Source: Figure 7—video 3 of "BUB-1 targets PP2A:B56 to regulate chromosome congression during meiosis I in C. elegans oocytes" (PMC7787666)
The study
The authors film meiosis I in fertilised oocytes dissected from C. elegans, and test what the phosphatase PP2A does there and what determines where it is found. PP2A has a scaffold, a catalytic and a regulatory (B) subunit; PAA-1 is the only scaffold subunit in the worm.

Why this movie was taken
It compares four genotypes, one per row from top: wild type; BUB-1 L282A,V285A (two residues changed in an LxxIxE motif, a type of short motif known to bind B56 regulatory subunits); BUB-1 K718R,D847N (kinase domain changed); and all four changes together. Columns: GFP::PAA-1 (grey), mCherry::histone marking chromosomes (grey), and merge (GFP green, histone magenta). Spinning-disk confocal, maximum-intensity projections; GFP despeckled. Each row has its own clock, in seconds relative to metaphase I (0 = last frame before chromosome separation is seen); the rows start at different times, from -180 to -80 s. Scale bar 10 µm.

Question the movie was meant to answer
Where is GFP::PAA-1 during meiosis I, and does its location or level differ between the BUB-1 mutants and wild type?

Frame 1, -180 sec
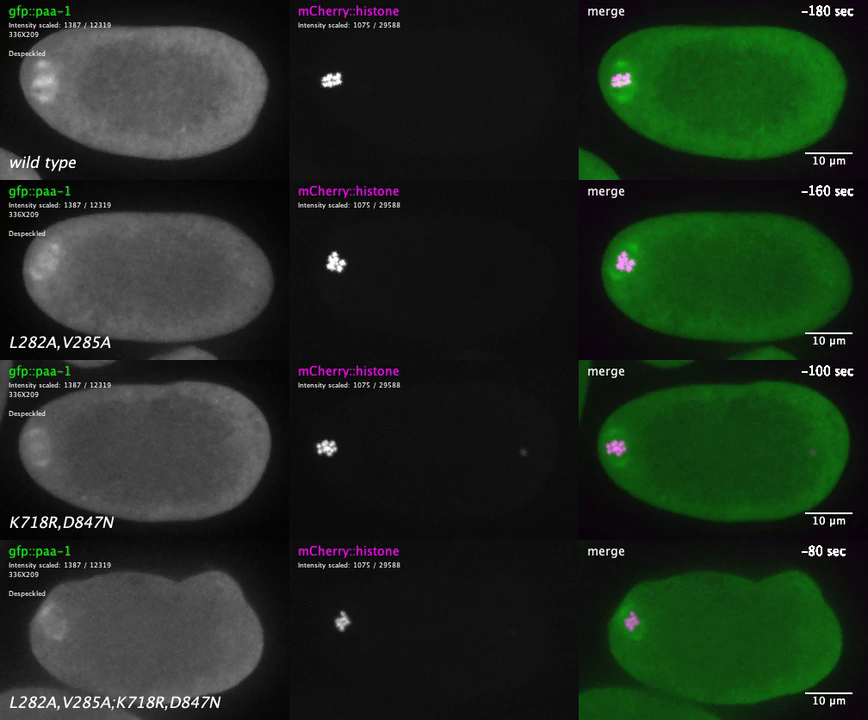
These fertilised oocytes are in meiosis I, before segregation, and each must pull its homologous chromosomes apart on a small spindle built without centrosomes. *C. elegans* oocytes carry six paired chromosomes (bivalents). Kinases and phosphatases such as PP2A regulate how these attach, align and separate. PAA-1 is the worm's only PP2A scaffold, so its GFP tag reports all PP2A forms, including cytoplasmic pools. From other work, BUB-1 sits at kinetochores and in a ring between paired homologues (PMC6679583), and B56 subunits bind LxxIxE motifs. The mutants therefore ask whether BUB-1's motif, its kinase domain or both bring PP2A to the chromosomes.

In each oocyte the bivalents lie compactly near the cortex at one end, and PAA-1 is enriched around them above a broad cytoplasmic pool. The wild type, at -180 s, has a sharp band through the middle of the bivalents plus a bright patch on either side, probably the spindle poles, with the spindle axis roughly parallel to the nearby cortex. The motif mutant (-160 s) keeps pole patches about as bright as these, but its bivalents are loosely clustered and PAA-1 over them is diffuse, about four-fifths of wild type above cytoplasm. The kinase-domain mutant (-100 s) shows a dimmer version of the same three-part pattern, with about half the chromosomal signal; its faint distant histone spot is probably sperm DNA. The combined mutant (-80 s) still marks its presumed poles, one more brightly, but its chromosomes have only about a third. The loss is thus greatest at chromosomes.

Display scaling matches across rows, but each genotype is one oocyte at a different stage, so these differences are only suggestive.

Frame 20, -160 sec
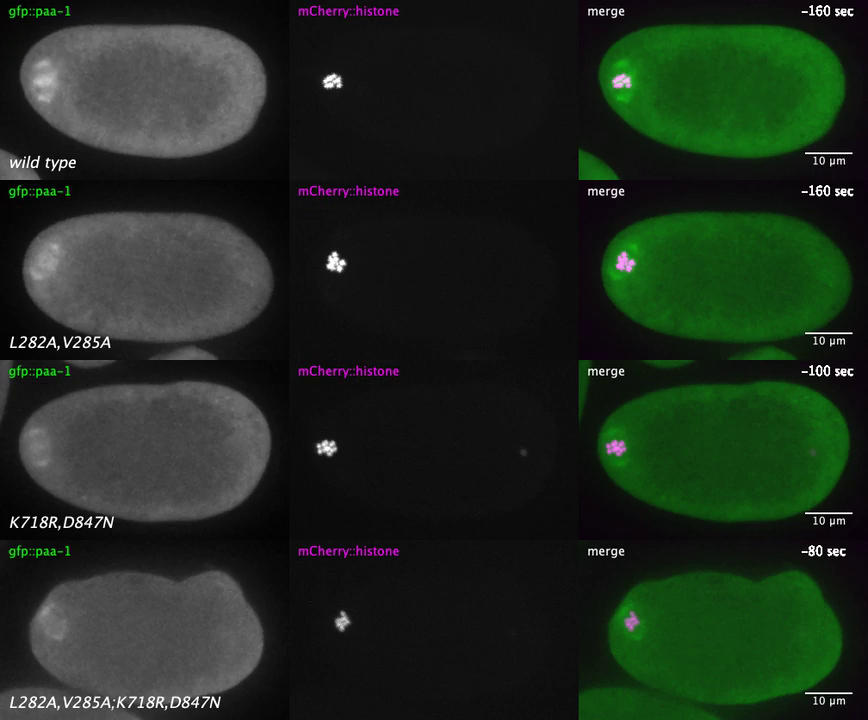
In the wild-type oocyte, the spindle is still adjusting the bivalents before segregation. Over 20 s they shift from two fairly neat, elongated rows into a slightly shorter, rounder cluster, with no separation of homologues. This small rearrangement probably reflects microtubule and motor forces moving bivalents within the spindle, although some apparent movement could come from spindle rotation in the projection.

PAA-1 keeps the same three-part pattern while the chromosomes move: a central band at the bivalents and a patch on either side toward the presumed poles. The persistence of this pattern suggests that PP2A is held at chromosomes and spindle during alignment, probably by binding partners that keep recruiting it from the cytoplasmic pool, but a steady pattern cannot show how fast it exchanges.

The three mutant rows are held at their starting clocks, so their unchanged PAA-1 and chromosomes say nothing about stability.

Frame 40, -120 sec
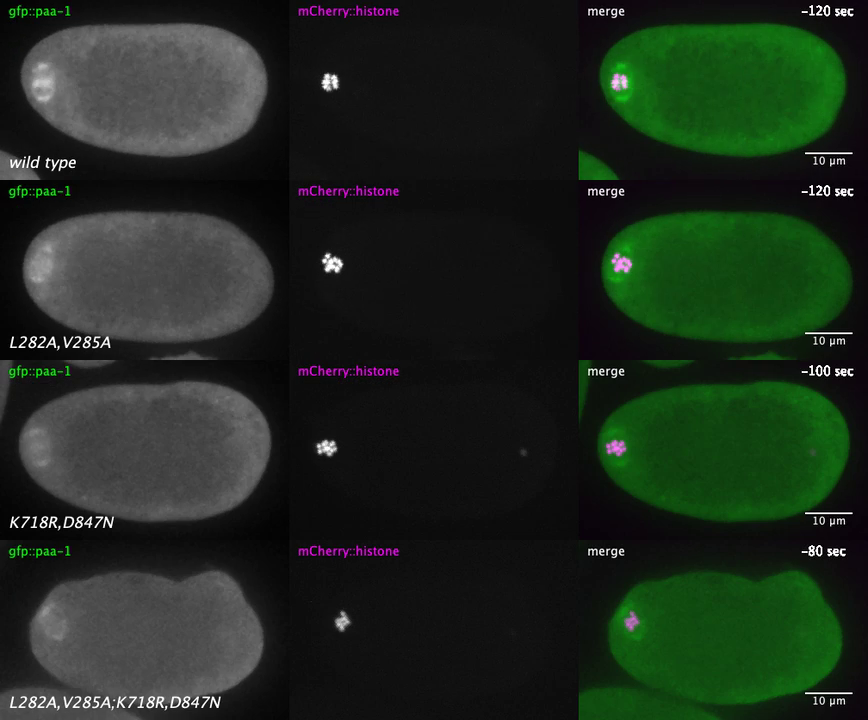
The wild-type spindle is bringing its bivalents into a more ordered array, still without separating homologues. Between -160 and -120 s the chromosome cluster narrows across the spindle and lengthens along the line joining the flanking PAA-1 patches. This would fit bivalents turning their long axes toward the poles, although rotation in the projection could contribute. PAA-1 keeps a distinct band at the chromosomes between these patches, brighter than the patches themselves, so its enrichment there persists through the reorganisation.

The motif-mutant row is now running on the same clock, allowing a time-matched comparison. Its bivalents shift about 0.7 µm toward the cortex, so forces still act on them, but they stay in an irregular cluster. PAA-1 marks its presumed poles nearly as strongly as in the wild type and still covers the bivalents, at about three-quarters of the wild-type level above cytoplasm, but spread evenly rather than drawn into a central band. This suggests that BUB-1's LxxIxE motif helps concentrate PP2A between homologues, probably through B56, while the poles and part of the chromosomal pool do not need it. Poorer alignment could itself blur a band.

The other two mutants are still held at their starting frames.

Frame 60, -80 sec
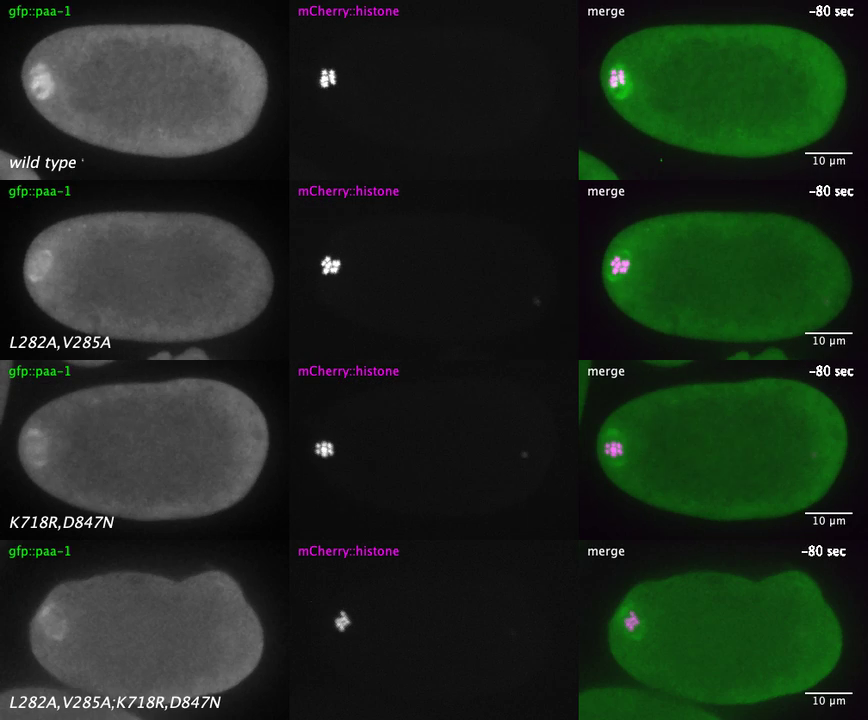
The wild-type spindle seems to be compacting or turning before segregation. Its bivalents now form two closely spaced columns, still unseparated, while the PAA-1 band and flanking patches draw into a smaller, ring-like focus. Worm meiotic spindles are known to shorten and rotate before anaphase; either could produce this, and end-on projection could merge the patches. PP2A therefore appears to stay concentrated while its arrangement changes.

The motif mutant's bivalents also gather, into a tighter rosette, so its spindle can still organise them. Its PAA-1 fills the oval spindle zone fairly evenly, brighter at the presumed poles, and still forms no band at the now better-gathered bivalents, making poor alignment a less likely sole explanation. The kinase-domain mutant has started moving: its bivalents compact while its PAA-1 stays dim.

All four rows now share -80 s. PAA-1 at the chromosomes, measured above each oocyte's cytoplasm, is about 70% of wild type in the motif mutant, 50% in the kinase-domain mutant and 35% in the combined mutant, which nevertheless keeps distinct pole patches around dim chromosomes. This supports contributions from both BUB-1 regions, mainly at chromosomes, although one oocyte per genotype cannot separate recruitment from differences in expression or spindle orientation.

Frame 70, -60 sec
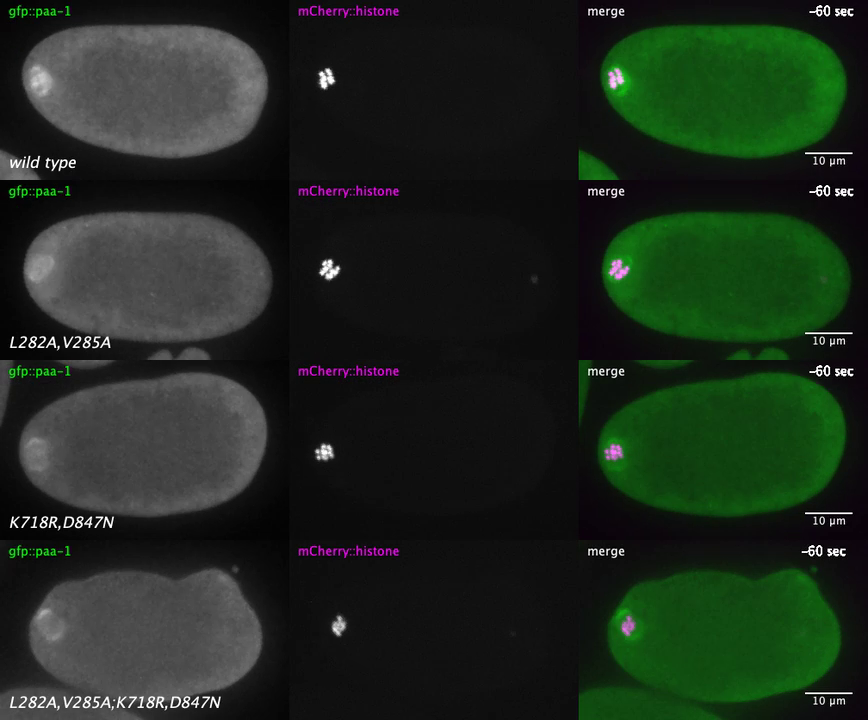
All four spindles are still rearranging or turning with their homologues unseparated. In the wild type, the two bivalent columns tilt together. The shared tilt suggests that the whole array is turning, probably as the spindle begins to rotate, though movement in depth could look the same. PAA-1 changes from a ring-like focus into a compact patch that is bright over the bivalents, so PP2A stays concentrated at the chromosomes as the spindle turns.

The motif mutant's rosette opens and shifts inside a smaller, oval PAA-1 zone that covers the bivalents without a sharp focus, still at about 70% of the wild-type level above cytoplasm. The kinase-domain mutant's PAA-1 zone also draws in and stays dim. The combined mutant, now moving, gathers its bivalents into a rounder cluster, while its PAA-1 intensifies at two opposite ends of the spindle zone, the cortex-facing one reaching about the brightness of the wild-type poles, around dim chromosomes. Spindle compaction therefore appears to proceed in the mutants, and PP2A can gather at the probable poles without both intact BUB-1 regions, whereas its enrichment at chromosomes falls stepwise from the motif to the kinase-domain to the combined mutant.

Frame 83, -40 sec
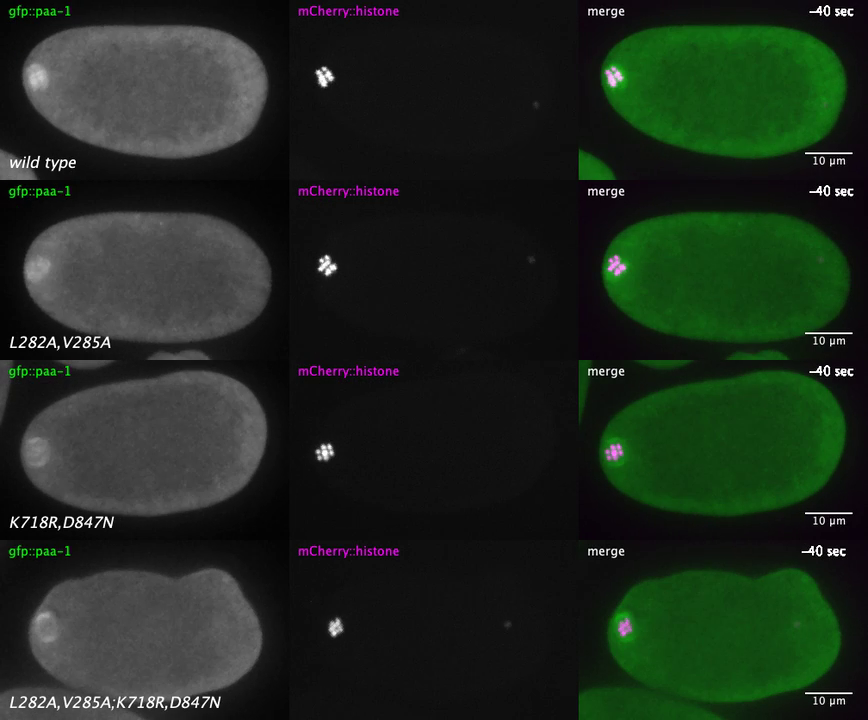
The spindles keep shrinking and settling against the cortex, where half the homologues will later be discarded in a polar body; no homologues have separated yet. The wild type's two tilted bivalent columns start to merge into a broader, rounder cluster, consistent with the spindle still turning. PAA-1 tightens into a small patch, about 6.7 µm long compared with 8.1 µm 20 s earlier, that remains brightest over the bivalents, so PP2A stays concentrated at chromosomes close to segregation.

The motif mutant's PAA-1 zone shrinks too, with uneven signal over the bivalents at about 70% of the wild-type level, so a substantial chromosomal pool remains. The kinase-domain mutant's bivalents resolve into a neat open array, probably seen partly end-on, inside a dim PAA-1 ring with a similarly dim signal over the chromosomes. In the combined mutant, bivalents and PAA-1 move together toward the cortex, and PAA-1 forms two bright caps joined into a ring around a dim interior. PP2A at the probable poles thus persists while its chromosomal enrichment is only about 40% of wild type. Ordered bivalents without a bright PAA-1 focus again argue that poor alignment is not the whole explanation, although viewing angle still matters.

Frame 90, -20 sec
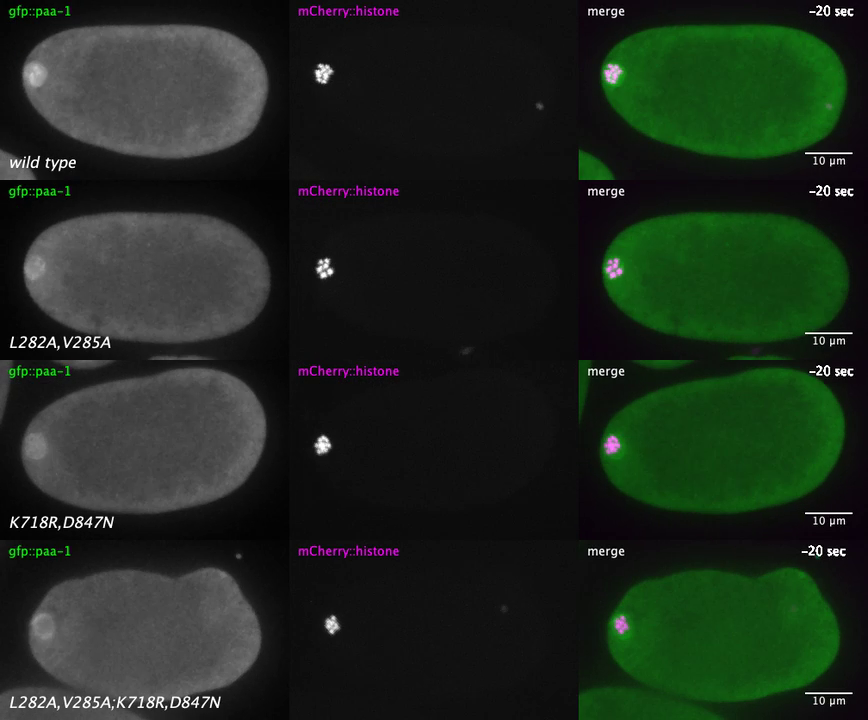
The spindles are now compact and close to the cortex, one 20-s step before metaphase I, with homologues still paired. All four chromosome clusters edge cortexward, and the wild-type bivalents round up into a fuller rosette, consistent with late spindle rotation. Wild-type PAA-1 stays brightest and breaks into small foci over the rosette, suggesting that PP2A is concentrated on or around individual bivalents.

The motif mutant's bivalents spread into a loose, elongated group inside a shrinking PAA-1 zone that keeps a rim and patchy interior. In the kinase-domain mutant, the open rosette closes into a tight cluster and its PAA-1 ring becomes a dim, nearly even disc. Spindle shortening or turning could overlay the rim on the chromosomes, so this need not be new recruitment. The combined mutant's ring tightens around a still-dim interior although its bivalents are compact, so spindle compaction alone does not produce a chromosomal PP2A focus. This again fits BUB-1-dependent recruitment.

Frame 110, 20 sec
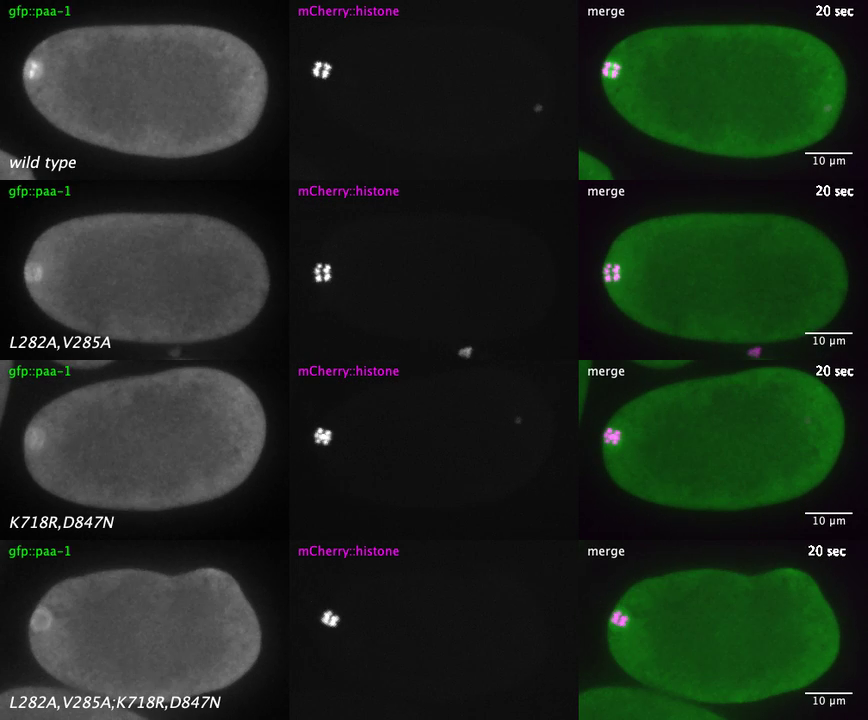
The oocytes are entering anaphase I, the step that pulls homologues apart. The trigger is probably separase cutting cohesin, which would release the homologues to spindle forces. At 0 s the clusters are still joined. By 20 s the wild-type chromosomes form two sets with a narrow gap, one nearer the cortex, so the spindle axis now points roughly toward it. The motif mutant's chromosomes separate similarly, into two clear columns, and the combined mutant's form two closer, oblique groups. The kinase-domain mutant's rosette only loosens, perhaps because its axis is tilted in depth.

Wild-type PAA-1 contracts into a few intense foci around the middle of the separating sets. Their peak rises by about 40% since -20 s while the summed signal around the chromosomes does not rise, suggesting that PP2A already there concentrates between the homologues. Motif-mutant PAA-1 instead splits with the chromosomes, slightly brighter over each set than midway. Kinase-domain-mutant PAA-1 is a dim zone and combined-mutant PAA-1 a ring with a dim interior. Strong PP2A focusing therefore appears unnecessary for separation to begin, although this does not show that segregation will be accurate.

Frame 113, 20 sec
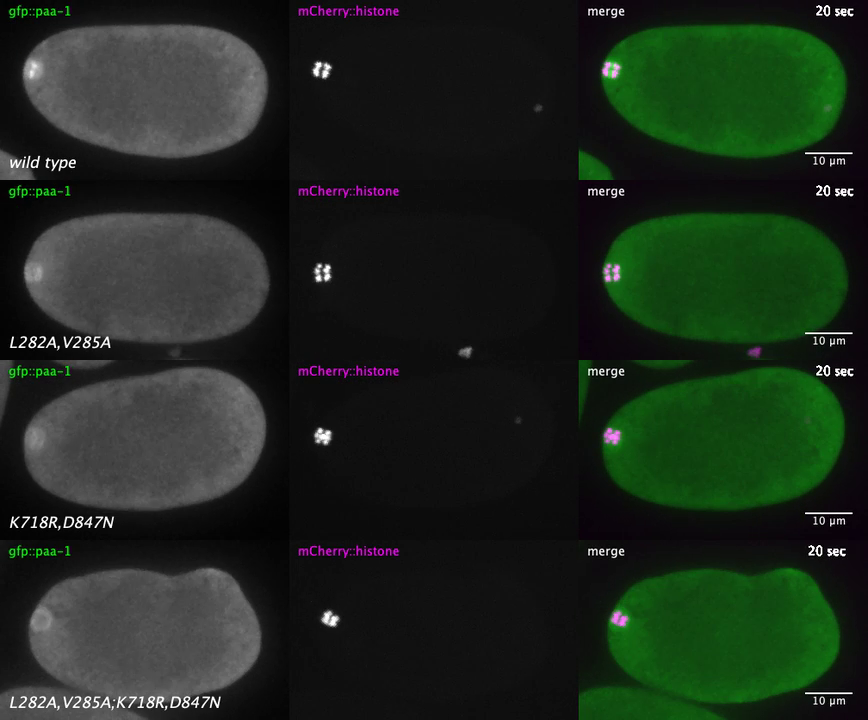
All four oocytes are held at the same 20 s time point, so no further separation or PAA-1 movement has occurred, and the lack of change does not mean that anaphase has paused.

The held view does help place the phosphatase. In the wild type, the strongest PAA-1 signal lies at and between the two chromosome sets rather than on their outer, pole-facing sides. This fits PP2A remaining near where homologues were joined, or beginning to shift into the central spindle, but one time point cannot tell these apart. Both the motif and combined mutants have visibly divided chromosome sets without a comparable PAA-1 focus between them, and the combined mutant keeps mainly the peripheral ring. The kinase-domain mutant's chromosomes are still an open cluster with no clear gap, so its segregation axis remains uncertain.

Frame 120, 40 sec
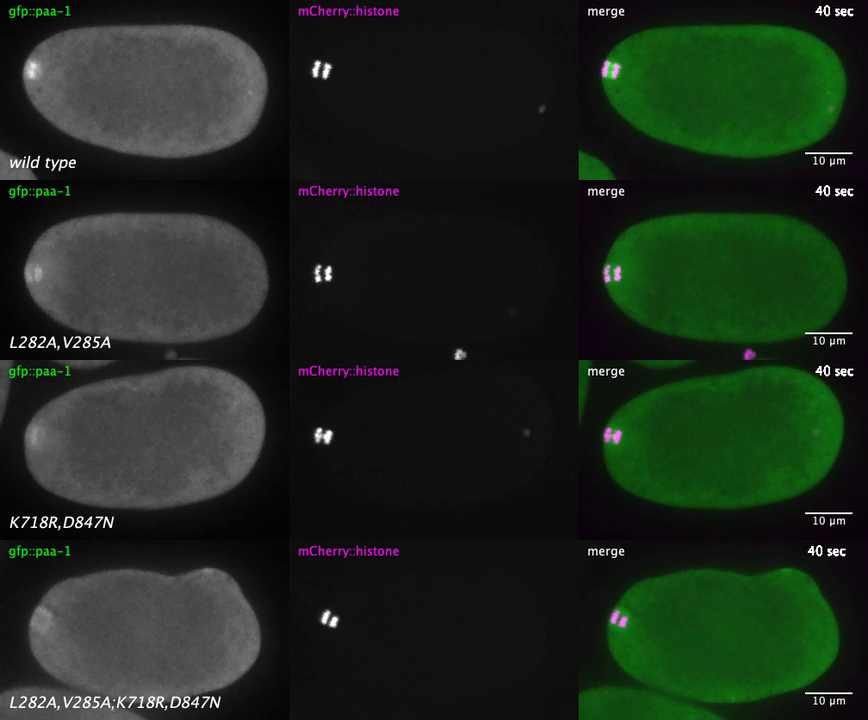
Homologues are now moving apart in early anaphase I in all four oocytes. Wild-type chromosomes have drawn into two compact parallel sets with a wider gap, and the motif and combined mutants also separate further. The kinase-domain mutant's rosette splits into two groups, one nearer the cortex, which settles its uncertain axis and makes a turn or a slightly later split the likely reason its gap was hidden at 20 s.

Wild-type PAA-1 stays bright, chiefly in the gap between the sets, favouring PP2A being left in or moving to the central spindle as chromosomes leave. In other work on worm oocytes, BUB-1 leaves the disassembling kinetochores but stays between the separating homologues in early anaphase (PMC6679583), where it could hold PP2A. Motif-mutant PAA-1 divides into two patches at the chromosome sets, about as bright there as in wild type; what it lacks is the strong signal between them. Kinase-domain-mutant PAA-1 is dim but highest in the gap, at about half the wild-type level. The combined mutant's ring loosens into a dim patch, probably as the spindle is remodelled. Early separation therefore proceeds without a strong PAA-1 focus; its accuracy remains untested here.

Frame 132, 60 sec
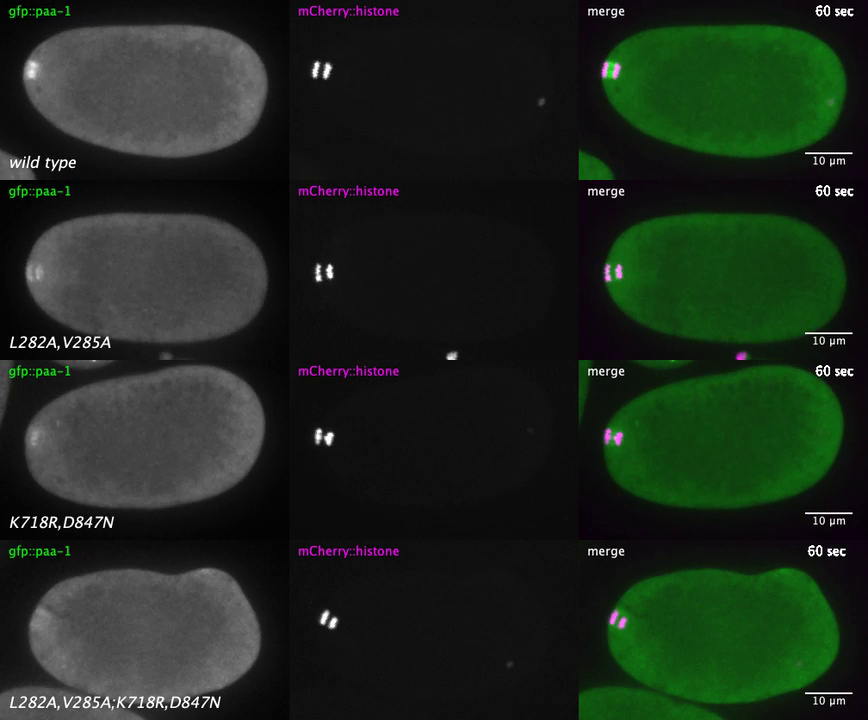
Anaphase I continues in all four oocytes, with homologues drawn into cleaner, more widely spaced sets. In the wild type the two sets stay parallel, now roughly 2.4 µm apart, and the motif mutant's are similar. The combined mutant's oblique sets and the kinase-domain mutant's less even groups also move apart. In other work on worm oocytes, microtubules between the sets drive much of this movement; they are unlabelled here.

Wild-type PAA-1 stays strongest and still fills the widening gap, supporting PP2A being held in the central spindle rather than simply carried outward on chromosomes. The motif mutant's PAA-1 resolves into two stripes on or just inside its chromosome sets, with less between them, so a pool of PP2A associates with chromosomes or nearby spindle without the motif. The kinase-domain mutant's haze sharpens into small, dim foci in the gap, about half as bright as the wild-type focus, so its remaining PP2A is mainly central. The combined mutant loses its ring and keeps only a diffuse haze around both sets with no focus, fitting additive loss, though from one oocyte.

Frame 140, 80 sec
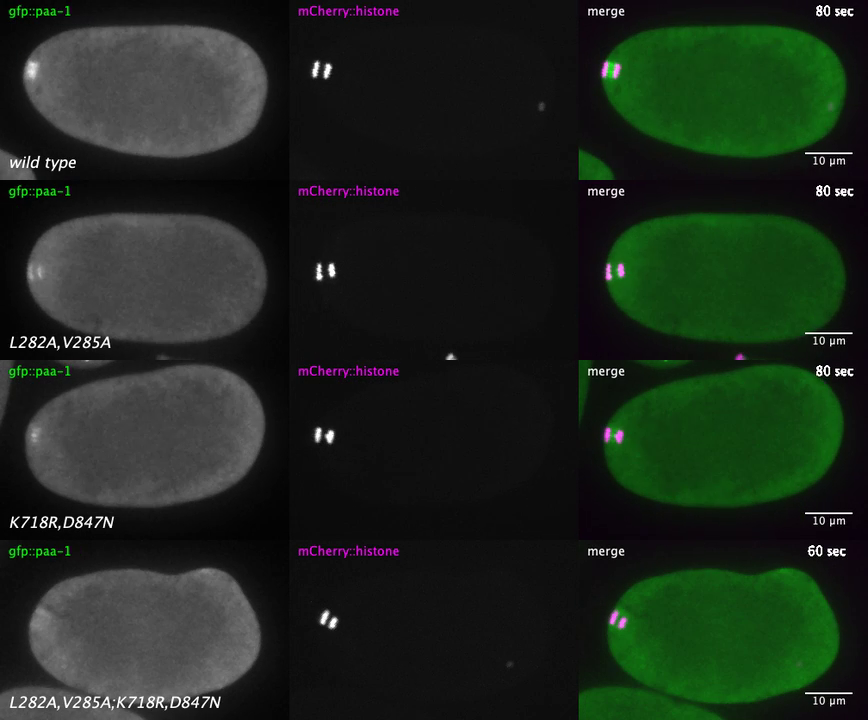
The three oocytes still advancing are continuing anaphase I, but slowly: their homologue sets gain only about 0.1 to 0.3 µm in 20 s and stay compact, and the motif mutant's are now slightly farther apart than wild type (2.7 versus 2.5 µm). Kinase-domain-mutant chromosomes gather into two neater sets with a clear gap, so its forces still separate homologues.

Wild-type PAA-1 remains the brightest and fills the space between the sets, which fits PP2A held on central-spindle material; its signal over the chromosomes themselves declines. The motif mutant's two PAA-1 stripes move apart less than its chromosomes and now sit on their inner, gap-facing sides, dimmer midway but without the central peak of the wild type. Its remaining PP2A is therefore probably on the inner chromosome surfaces or nearby spindle. The kinase-domain mutant's PAA-1 sharpens into a few small foci between the sets while the haze around them fades. The two mutants may therefore disturb different parts of PP2A targeting, though each is one oocyte.

The combined mutant is held at 60 s and adds no information.

